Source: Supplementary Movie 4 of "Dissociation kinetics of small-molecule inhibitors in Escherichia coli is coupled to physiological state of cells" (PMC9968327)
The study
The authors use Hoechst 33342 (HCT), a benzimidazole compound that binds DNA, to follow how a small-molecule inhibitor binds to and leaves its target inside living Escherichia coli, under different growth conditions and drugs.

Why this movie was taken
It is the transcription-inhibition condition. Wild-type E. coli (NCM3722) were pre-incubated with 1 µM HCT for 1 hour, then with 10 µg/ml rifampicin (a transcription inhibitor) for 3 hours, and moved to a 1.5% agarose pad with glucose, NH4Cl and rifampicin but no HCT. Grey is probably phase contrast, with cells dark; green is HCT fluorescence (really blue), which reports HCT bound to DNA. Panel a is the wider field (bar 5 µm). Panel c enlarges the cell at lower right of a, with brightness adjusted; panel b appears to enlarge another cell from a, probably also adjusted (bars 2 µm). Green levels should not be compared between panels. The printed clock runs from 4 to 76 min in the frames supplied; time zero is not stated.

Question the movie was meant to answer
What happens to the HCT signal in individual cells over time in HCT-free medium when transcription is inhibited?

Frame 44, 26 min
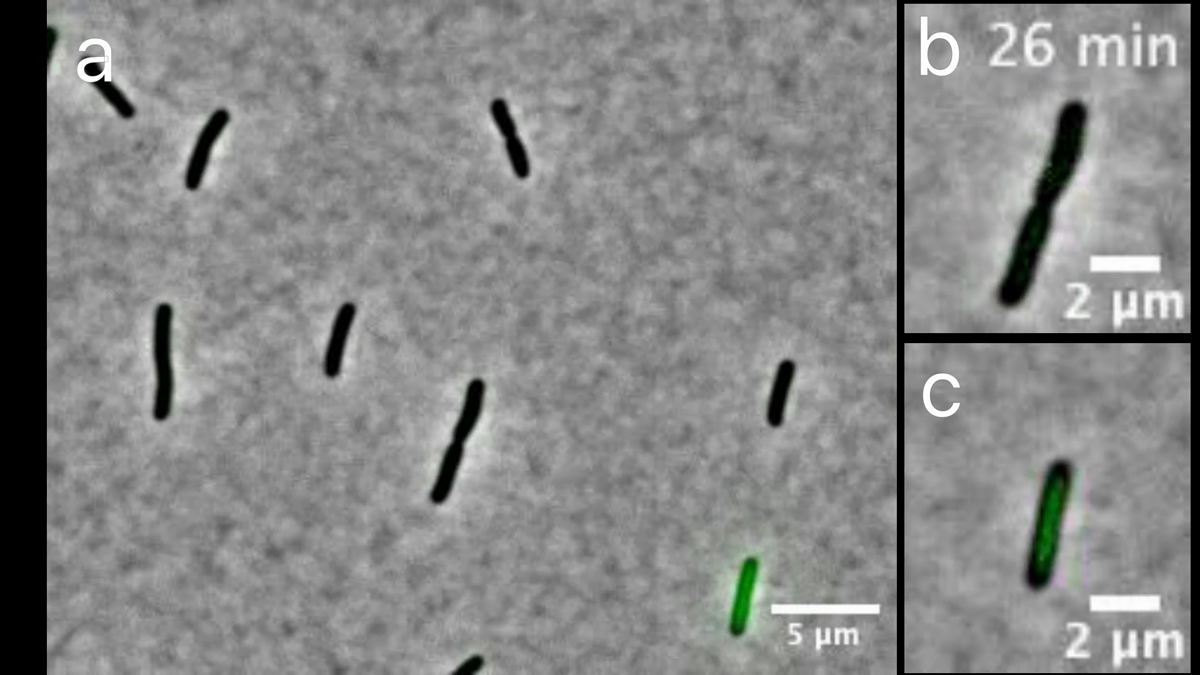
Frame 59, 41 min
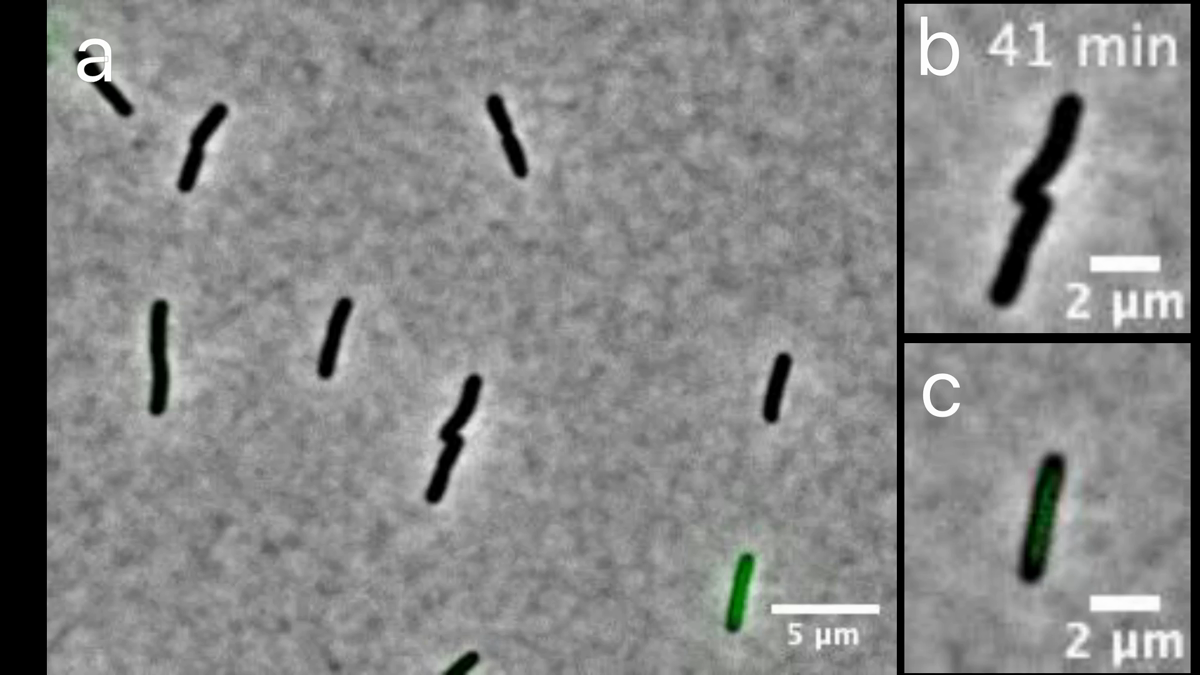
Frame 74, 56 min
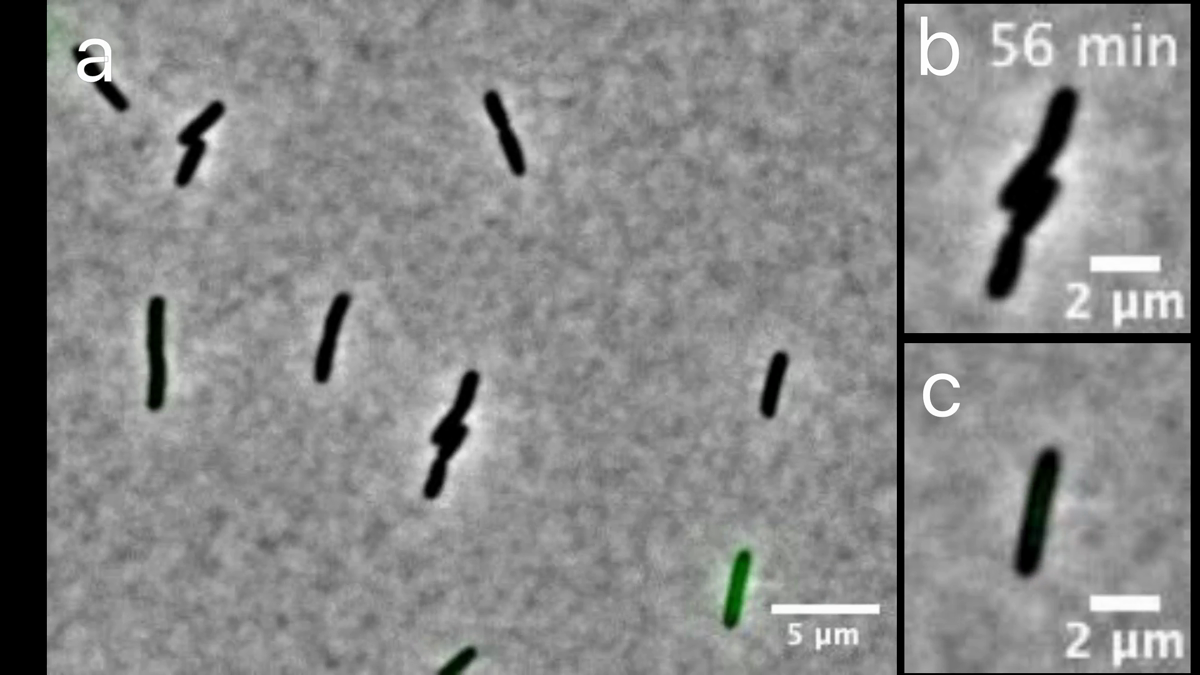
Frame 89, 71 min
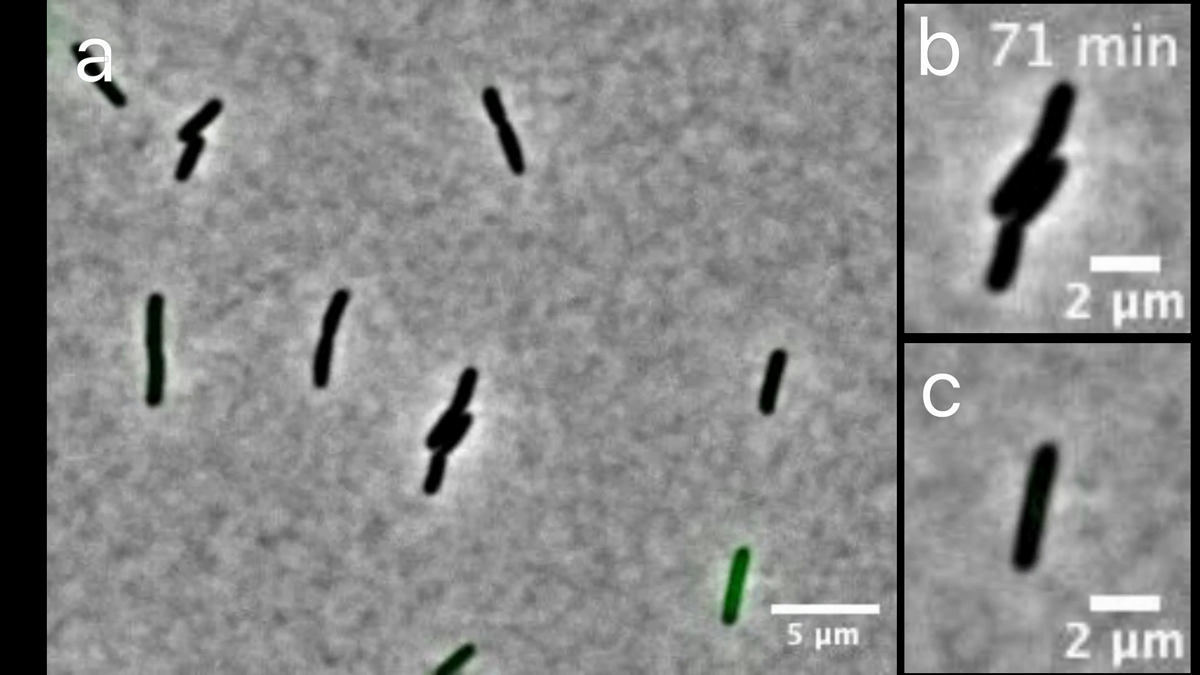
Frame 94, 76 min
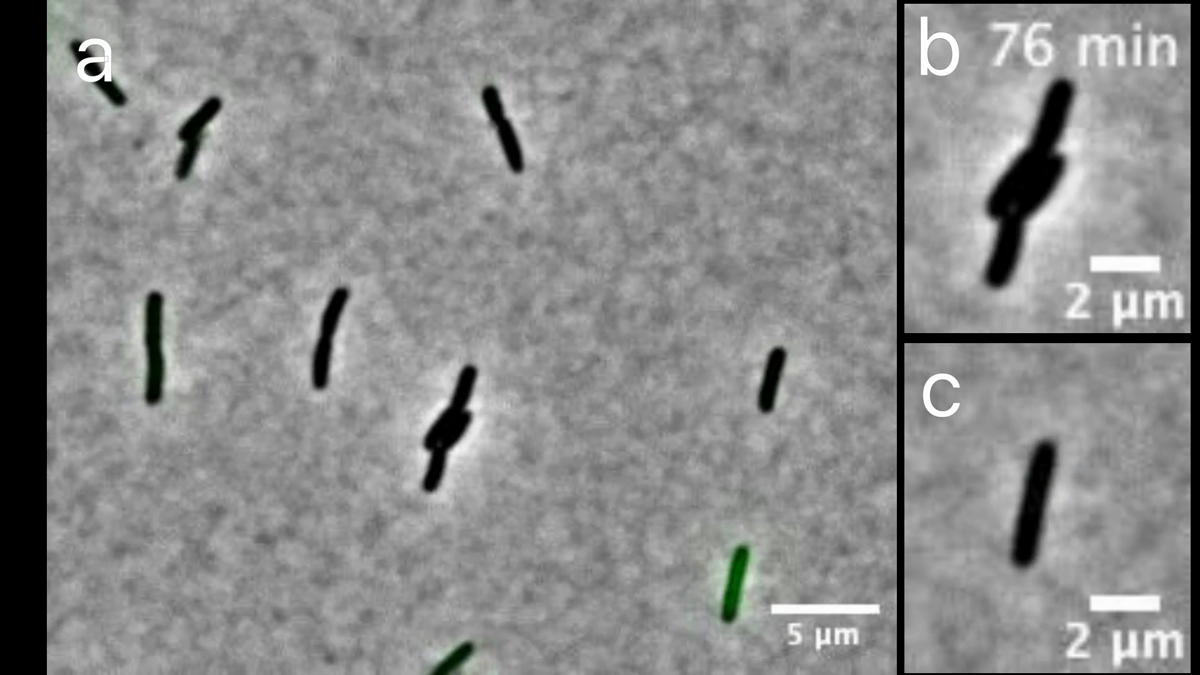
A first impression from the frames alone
Growth arrest and slight contraction precede a sustained regain of signal in drug-free medium. Seen: the long cell lengthens by about 10% up to 20 min, then stops and shortens by 3-4%. Its signal, which had been falling, rises from about 26 min to the end. Bleaching and dilution can only lower a signal. Inference: loss of turgor and membrane energy may disable export, so its DNA captures drug shed by other cells. The order suggests that energy failure causes the regain rather than drug binding causing the arrest. In other work (PMC8406135), E. coli with collapsed proton-motive force were HCT-bright and non-growing.

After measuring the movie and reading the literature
A stalled, shrinking bacterium refills with DNA dye
Under a transcription blocker, 4 of 7 fully visible bacteria regained some DNA-dye signal in nominally dye-free medium; in 2 of those 4 growth had first stopped and the cell had shrunk, while neither of the 2 cells that kept growing regained any.

The deciding tests of cause (voltage dye, tolC mutant, HCT-free rifampicin control, raw data) are unavailable, so what follows separates what is seen from what is guessed.

Seen: seven cells stay fully visible. Four regain signal late, one only faintly. In two of those four, shrinkage comes first. The long cell elongates 12.5% to 20 min, is shorter at 23 min and ends 6.4% below its maximum; its signal falls from 7.3 to 2.1 at 23 min, turns at 26 and reaches 11.4 at 76. Length is robust to threshold and background stays flat. The right-hand cell peaks at 46 min, contracts at 51 and becomes detectably green at 56, although its onset crosses the detection floor. In a dividing pair both halves become green at 71-76 min, one as its phase contrast collapses; contraction there could not be verified.

Against: neither growing cell regains, but a very bright non-growing cell shortens about 4% and only loses signal, so arrest and shrinkage do not always bring net gain. Video coding inflates the step at 41 min; the gradual rises before and after it remain. Only the long cell exceeds its displayed starting level.

Lack of growth alone is insufficient: 0 of 10 chloramphenicol-stopped cells regained dye, agreeing with that drug's modest effect in Supplementary Fig 5. I infer that late in rifampicin treatment some cells lose an energised or intact envelope, contract slightly and take up residual dye. The laboratory's earlier work links lost proton-motive force to HCT-bright, non-growing cells through TolC. Here neither energy failure nor the dye source was measured. Carry-over is plausible because no wash is described for time-lapse samples; shedding by neighbours is not shown.

The order argues against dye gain triggering arrest, but both may follow other damage. Short-wavelength imaging can stop and kill E. coli. Bulk rifampicin cultures nevertheless stop, with a slight later fall in optical density, without such imaging. Autofluorescence remains open, because the late signal was not shown to be confined to DNA.

The paper plots falling or flat traces and states that bright cells eventually lyse; it does not describe regain. Dim-to-bright switching is published with a protonophore, and arrest, shrinkage, then uptake with a peptide. What remains new is that order for Hoechst during washout under rifampicin, in two cells of one movie: real, unreported, and of a known kind.

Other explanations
1. Light damage from DAPI-filter exposures as upstream cause (about 30%, compatible with the main reading). For: violet/blue imaging arrests and kills E. coli and changes transparency. Against: bulk cultures also stop and slip without imaging; chloramphenicol cells on a similar schedule show no such change, though imposed arrest may mask it. Doses unstated.
2. Blue autofluorescence or damage products rather than HCT (about 20%). For: no HCT-free rifampicin movie; late green covers more of the cell (axial half-width 85 to 93-112 px; detectable pixels 84% to 96%), so nucleoid origin is not shown, although coding changes affect this too. Against: 0 of 10 chloramphenicol-arrested cells brighten.
3. The paper's own model with residual HCT: less transcription, slower unbinding (about 15%). Does not predict contraction or lysis-like fading.
4. Display, drift, focus, neighbour light or video coding alone (about 5%). Coding exaggerates the 41-min step. Against: gradual rises on both sides, flat background, constant width. A top-left haze jumps 6.4 to 20.9 at 31 min, but the ring around the long cell stays below 2.
5. Concentration by shrinkage (under 2%): 8% area loss is too small.

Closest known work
Nearest: PMC8406135 (opened), same laboratory. CCCP-treated E. coli switch from HCT-dim to HCT-bright at varied times and stop growing; depends on TolC. Differs: protonophore added, HCT supplied, growth said to cease after the switch, no contraction reported in the passages read.
Nearest for order: PMC6298785 (passages): arrest, slight shrinkage, then uptake of tagged LL37 in E. coli. Differs: membrane-active peptide supplied from outside.
PMC13420454 (preprint, passages): shrinkage at arrest with membrane permeabilisation; rifampicin is a low-permeabilisation control, which counts against rifampicin alone being enough.
PMC7193368 (passages): light-induced arrest and death.
Left as new: this order for Hoechst during washout under rifampicin, without a protonophore or peptide, in 2 cells.

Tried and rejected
Repeated frames: accounted for. Threshold-dependent length: rejected. Global gain, drift, local haze: rejected as sole causes. Video coding: found, and exaggerates the 41-min step. Nucleoid-versus-whole-cell test: inconclusive, and the first run stopped with an error after two complete cells. Watershed of the dividing pair: failed from 56 min. Excluded from counts: the cell under the letter 'a' (green 2.0 to 7.5 at 66-76 min, length hidden) and two edge cells. Levels were not compared between panels.

